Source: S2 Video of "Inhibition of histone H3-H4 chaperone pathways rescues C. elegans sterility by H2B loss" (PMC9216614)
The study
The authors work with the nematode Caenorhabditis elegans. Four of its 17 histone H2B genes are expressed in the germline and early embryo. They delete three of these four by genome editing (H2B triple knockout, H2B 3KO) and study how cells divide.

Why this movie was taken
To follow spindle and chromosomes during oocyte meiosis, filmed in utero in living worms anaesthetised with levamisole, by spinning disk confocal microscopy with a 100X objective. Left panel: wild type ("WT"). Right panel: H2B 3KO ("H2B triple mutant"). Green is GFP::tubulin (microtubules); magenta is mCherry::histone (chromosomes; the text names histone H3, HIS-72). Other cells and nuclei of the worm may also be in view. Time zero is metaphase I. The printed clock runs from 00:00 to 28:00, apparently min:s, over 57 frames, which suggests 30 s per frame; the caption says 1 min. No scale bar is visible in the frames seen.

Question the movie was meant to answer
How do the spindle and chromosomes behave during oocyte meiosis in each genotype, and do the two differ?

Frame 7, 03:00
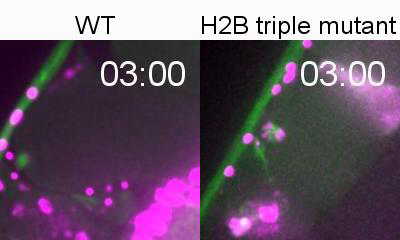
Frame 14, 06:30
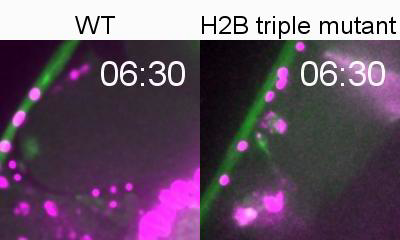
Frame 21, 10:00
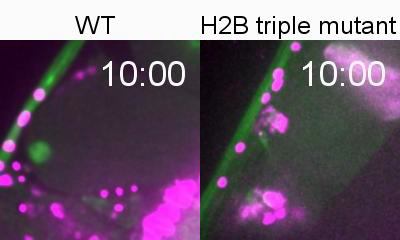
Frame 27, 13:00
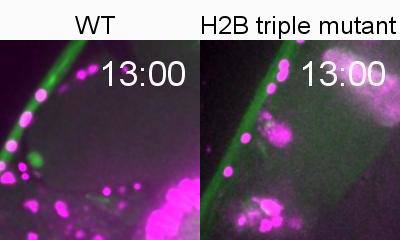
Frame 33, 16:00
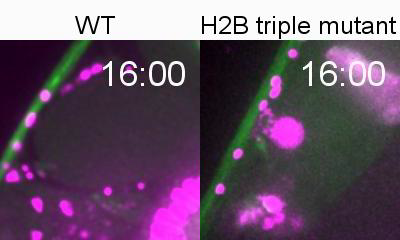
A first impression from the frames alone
The mutant waits about as long as a meiosis II before building a nucleus, but no second spindle is seen. Seen: mutant chromatin parts by about 01:30-02:00, the inner mass stays compact until about 10:00, then swells and brightens mainly at 11:00-14:00. No second tubulin mass forms. Wild type reaches anaphase I near 03:30-04:00 and begins anaphase II near 13:30, a similar interval of roughly ten minutes. Inference: the mutant may not exit straight from anaphase I. Its cytoplasm may run the meiosis II clock while its chromatin fails to support microtubule regrowth. That differs from skipping meiosis II through complete loss of CDK1 activity, and it would move the fault from the cell cycle to chromatin-based spindle assembly. The alternative is an early exit with slow decondensation, or a spindle outside the optical section (tissue shifted at 08:00-09:00).

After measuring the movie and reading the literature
Mutant egg builds nucleus without second spindle
In one filmed worm egg lacking most of one histone, the first division's microtubules lingered for about nine minutes, no second spindle was seen, and the inner chromosomes swelled into a nucleus; the timing does not show that the egg ran a normal second-division clock, and whether it was fertilised is untested.

What cannot be tested here comes first: there is no cyclin, CDK1 or envelope marker, no z-stack, no sperm-entry test and no second H2B 3KO movie. All timing rests on one mutant and one wild-type oocyte.

A wild-type worm egg divides its chromosomes twice before making a nucleus. The filmed egg lacking three H2B genes divides them once. The first reader proposed that its cytoplasm still ran the second division's clock while its chromatin failed to raise a spindle.

The missing spindle is real in this oocyte. Total tubulin around the mutant chromatin only declines, to background by about 15:00, whereas the same size of disc in wild type sees tubulin fall by 05:00, more than triple by 11:00 and fall again. One small outer spot does brighten locally at 10:30-12:00, probably the collapsing midzone. A second spindle forms in 4 of 4 other oocytes, one per genotype.

The waiting period needs partial correction. The inner chromatin stays near-compact to about 06:00, doubles in area by 09:30 and swells fastest at 10:00-14:00. Its histone signal rises 92% from 02:00 to 08:30, against 27% for the outer set. Between the sets, first-division midzone microtubules persist to about 10:00, a feature the first reader missed.

The clock argument is not supported because it compares different endpoints. Ten minutes in wild type is anaphase I to anaphase II; in the mutant it is anaphase I to nuclear swelling. Measured to the nucleus, wild type takes up to about 14 min (its focus is poor just before), and the mutant 4.5-5 min to the onset of swelling or 8-9.5 min to obvious swelling. Wild type needs up to 4 min from anaphase II, so the mutant is not immediate. A slow, failed exit from anaphase I fits best, at about 0.6. That state is inferred.

The source paper already states that the midzone persists, no first polar body forms and the second spindle fails; its Fig 2F shows swollen chromatin with remaining tubulin at 12 and 14 min, with the pattern in 87.5% of 24. Only the timing argument is additional.

One cause remains untested. Sperm factors promote meiosis II in this species. The paper's example knockout embryo has one large nucleus and no visible polar body, and the mutant plane lacks the rows of sperm visible in wild type, though my automated count could not confirm this. Against it, oncohistone eggs that assemble a meiosis II spindle also keep a persistent midzone and fail extrusion, which favours a chromatin cause.

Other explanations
1. Normal meiosis II clock with chromatin unable to nucleate microtubules (first reader): about 0.15. For: obvious swelling about 9 min after separation, near-compact until about 06:00. Against: the matched interval compares mutant nucleus with wild-type anaphase II; to the same endpoint wild type takes up to 14 min; the same chromatin carried a meiosis I spindle minutes earlier. Not excluded without a CDK1 or cyclin reporter.
2. Oocyte not fertilised or not activated by sperm. This is a cause, compatible with the best explanation, so it is not summed with the others: about 0.35. For: no meiosis II, no polar body, one large nucleus without visible polar body in the single example embryo of S4C; sperm factors promote meiosis II; rows of sperm-sized dots beside the wild-type egg, irregular blobs beside the mutant (visual only, 1 oocyte each). Against: my blob counter was not selective and does not support the visual contrast; sperm may be out of plane; oncohistone eggs that do assemble a meiosis II spindle also show persistent midzone and failed extrusion, favouring a chromatin cause; the paper calls them embryos.
3. Second spindle out of plane: about 0.07. Against: both chromatin sets and the midzone stay in view from 00:00 to about 15:00. No z-stack.
4. Brightening before 05:00 is only compaction or focus: about 0.5, since area shrinks 01:30-02:30 and the rise is small. Less likely for the later doubling, though the outer set also rises 27%.
5. Duplicate or spliced frames: excluded for the interval; every consecutive pair differs.

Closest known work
Nearest opened: PMC9216614, the source. Same: persistent midzone, no polar body, no second spindle, later nucleus. What is left as new: only this one-oocyte timing (slow swelling from about 06:30) and the point that it does not match a meiosis II clock.
PMC12273631 (opened in passages): sperm SPE-11 and oocyte OOPS-1 are needed to complete meiosis and form polar bodies, with some oops-1 oocytes arrested in anaphase I (9/41); it states that sperm GSP-3/4 and GSKL-1/2 act with MEMI-1-3 to promote meiosis II. Same: failed polar bodies, stalled meiosis. Differs: sperm and activation mutants, not histone loss.
PMC11042349 (opened in passages): Ran-GEF loss gives first polar body failure, yet a meiosis II spindle forms. So polar body failure alone need not block meiosis II.
PMC5161279, Ataeian et al. 2016: could not be opened; known only as cited in PMC12273631.
McNally and McNally 2005: not opened; recall only, that unfertilised oocytes pass anaphase I without a polar body or second spindle. A lead, not a test.
PMC6555832: search opening only; H3.3K27M causes ectopic replication in germ cells.

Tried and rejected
Automated count of sperm-sized dots: not selective (it returned other nuclei and large blobs), so it neither supports nor refutes absent sperm. Inner brightness after 13:30: saturated. Outer brightness after 08:30: contaminated by neighbouring nuclei. Green rings around the swollen nucleus: display or compression edges, also seen around somatic nuclei, not read as envelope or microtubules. My earlier wording that the inner mass grows steadily from 03:00 and the outer set does not brighten was too strong: area is near-flat to 06:00 and the outer set rises 27% by 08:30.

